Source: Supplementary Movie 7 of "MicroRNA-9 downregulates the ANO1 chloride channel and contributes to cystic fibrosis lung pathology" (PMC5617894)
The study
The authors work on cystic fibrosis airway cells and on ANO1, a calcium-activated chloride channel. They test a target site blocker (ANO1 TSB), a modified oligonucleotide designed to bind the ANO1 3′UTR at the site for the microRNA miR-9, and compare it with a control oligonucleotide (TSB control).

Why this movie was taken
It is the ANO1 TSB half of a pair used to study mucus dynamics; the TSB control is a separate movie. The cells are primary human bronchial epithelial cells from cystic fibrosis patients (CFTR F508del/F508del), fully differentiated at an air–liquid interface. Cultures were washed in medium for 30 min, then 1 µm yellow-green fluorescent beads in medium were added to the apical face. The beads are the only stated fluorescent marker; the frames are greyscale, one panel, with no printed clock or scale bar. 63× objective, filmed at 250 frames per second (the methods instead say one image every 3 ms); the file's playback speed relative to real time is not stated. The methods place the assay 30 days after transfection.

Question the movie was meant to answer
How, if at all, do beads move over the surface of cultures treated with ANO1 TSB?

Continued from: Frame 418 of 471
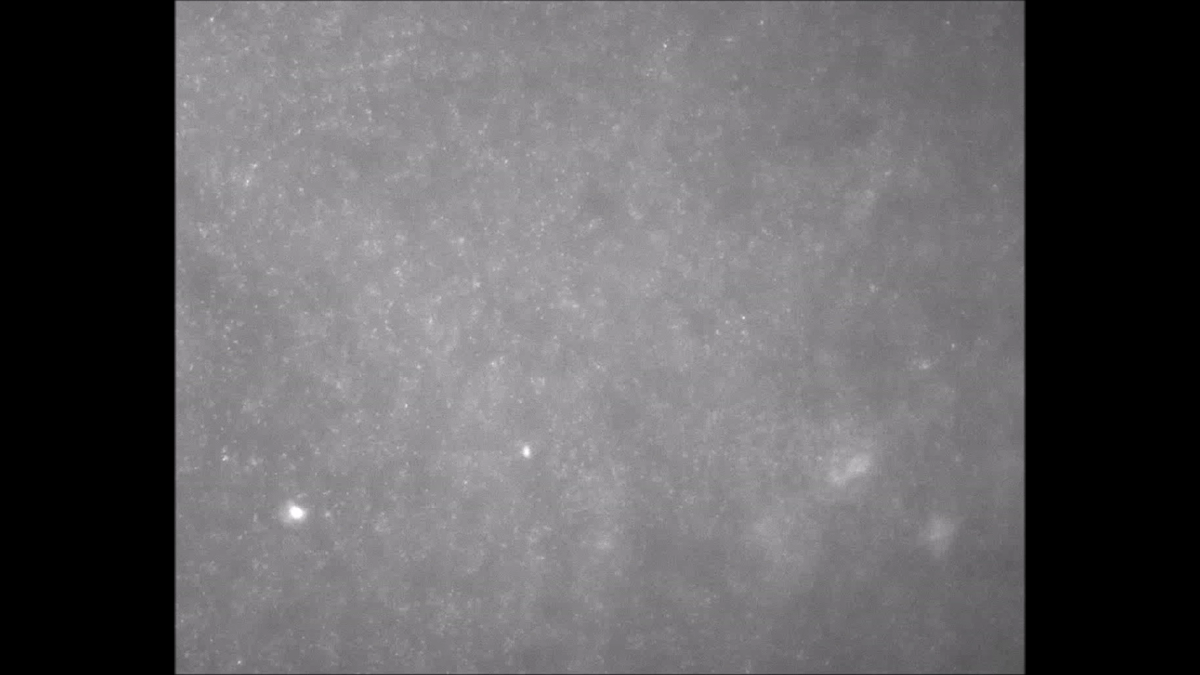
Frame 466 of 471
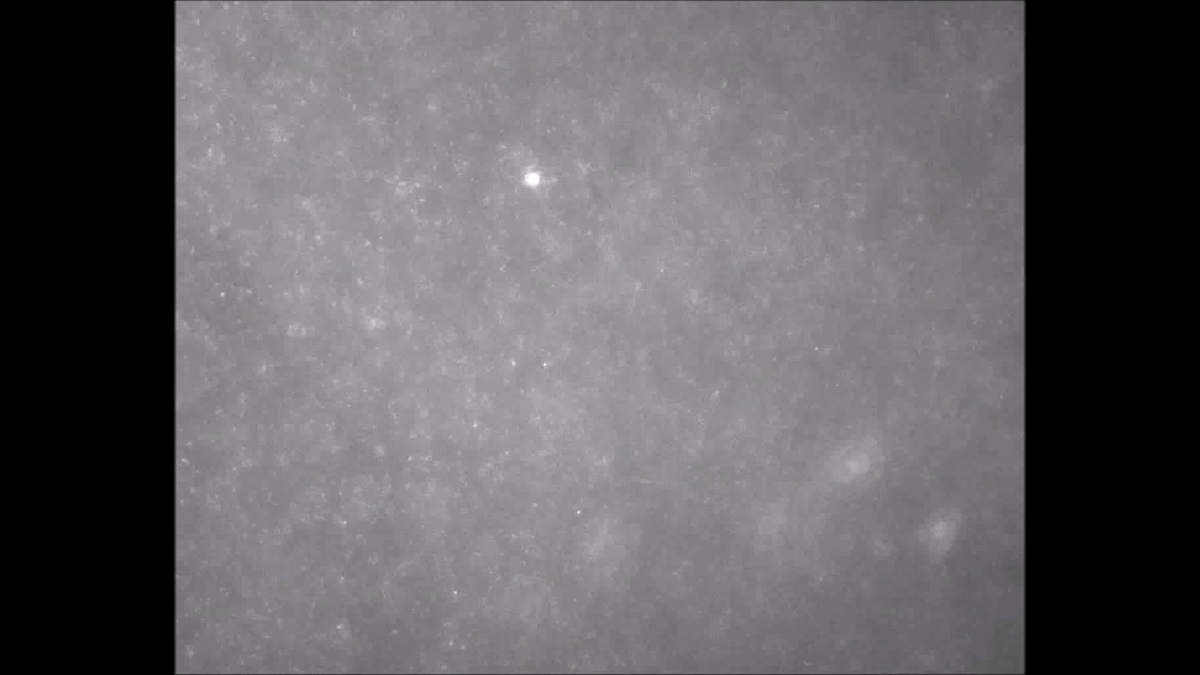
The epithelium still carries mucus-bound material along a sustained, curving path. The larger aggregate crosses much of the bead-rich side, first heading obliquely toward the bead-sparse side, then turning more directly toward the raft's former end. It speeds up smoothly to about one and a half times its starting pace by the turn, then slows again, as expected if ciliary alignment and drive, or its height in the fluid, vary along its route. At its fastest it outruns most fine beads around it, and it looks haloed there, so it may have risen or sunk out of focus into quicker fluid. The smaller aggregate goes on at an even pace for a few images, dims and can't be followed further, perhaps leaving focus.

The larger aggregate's halo shifts off-centre behind its core, then largely disappears, so the clump may be rotating or changing height. The elongated and small masses stay held.

By now, directed though uneven transport is clear in this ANO1 TSB culture. Cilia probably drive it, but flow in the added medium isn't excluded, and crediting ANO1 needs the control movie.

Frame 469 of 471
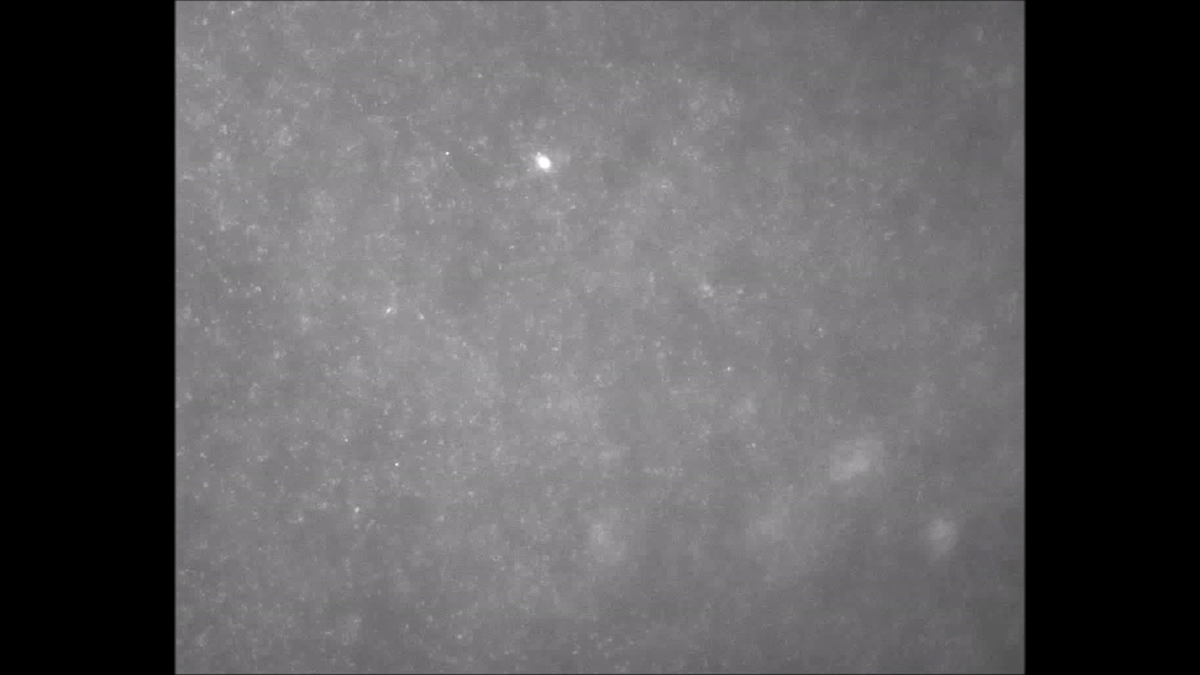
The epithelium keeps carrying the larger mucus-bound aggregate toward the raft's former end, veering slightly to the bead-sparse side, so transport persists almost to the end of the movie. All the visible change comes in one step, so speed can't be judged. On the bead-rich side, a soft clump probably reappears as a brighter, sharper point after a step of similar length and heading. If that match is right, the two share one local current, as aligned ciliary beating or flow in the medium could give.

The aggregate's core goes from round to slightly elongated, and a faint patch now lies on its bead-sparse side instead of its bead-rich side. This favours an irregular clump turning as it travels, although defocus or background beads could contribute. The elongated mass changes outline and the small mass rounds up, both in place, so held mucus is still being deformed without release. Most fine puncta have no sure match.

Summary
In airway epithelium, cilia beat in a watery layer and push mucus along, and chloride secretion helps keep that layer deep. CFTR F508del weakens this supply, and ANO1, which miR-9 represses (PMC7312818), could partly replace it. Here only the beads, free or mucus-bound, report on the unlabelled cells. Times are frame numbers; after the first few frames each image is held for three, so relative paces can be compared although true speed is unknown.

Fine beads flow together from the first images, obliquely toward one end and the bead-sparse side, along a pattern that changes little through the movie. A two-lobed mucus raft crept the same general way, stalled at frames 100–115 while beads beside it kept flowing, resumed and left by about frame 190. A faster bead cluster with a linked string crossed at frames 172–223, its string turning at nearly constant spacing (frames 193–211) before both sped up threefold and left. New aggregates kept entering from upstream (frames 268–469). The elongated and small masses changed shape but stayed in place throughout, so the moving material wasn't whole-field drift. Cilia are the probable drive, though their beating is never seen directly and flow in the added medium isn't excluded.

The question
The movie partly answers it. Beads do move over this ANO1 TSB culture: the fine beads share a coherent, sustained flow, steady to within about a tenth between images and rising slightly overall, and mucus-bound groups travel with it along graded, slightly fanning paths (frames 28–136, 172–223 and 376–469). Some material remains held from first to last frame. In the paired TSB control movie, with the same image timing, beads also flow coherently past held masses, but with a typical step a little over half as long and a nearly still region on one side. This is one field each, so it suggests faster transport with the blocker without proving it. Replicates and a scale are needed; ANO1 activity and fluid depth aren't shown.

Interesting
First, aggregates move at very different paces, even on one route: a compact clump passed between the held masses (frames 214–220) about six times faster than a loose cluster did (frames 355–385). Position alone can't explain this; height or mucus stickiness must matter too. Beads in cilia-driven fluid do move at different speeds at different heights (PMC5510810). I am sure of the difference, not the cause. Test by tracking beads at several depths while imaging beating, then stopping cilia.

Second, the raft slowed its surroundings. Fine beads around it moved at its own pace, then about twice as fast after it left, while distant beads hardly changed. With the stall, this suggests a broad gel that catches on the surface; in pig airways, gland mucus bundles also move intermittently by attaching and detaching (PMC8620232). The speeds are clear; the attachment is a guess. Test with MUC5AC and MUC5B labelling, or a reducing agent, which frees tethered strands in cystic fibrosis pigs (PMC9060506).

Third, the elongated and small masses stay held while clumps pass over or between them uncaught (frames 214–226, 268–295). They could be mucus tethered to secretory cells, or features of the cell layer. Retention is clear; identity is uncertain. The same mucin labelling would show which.

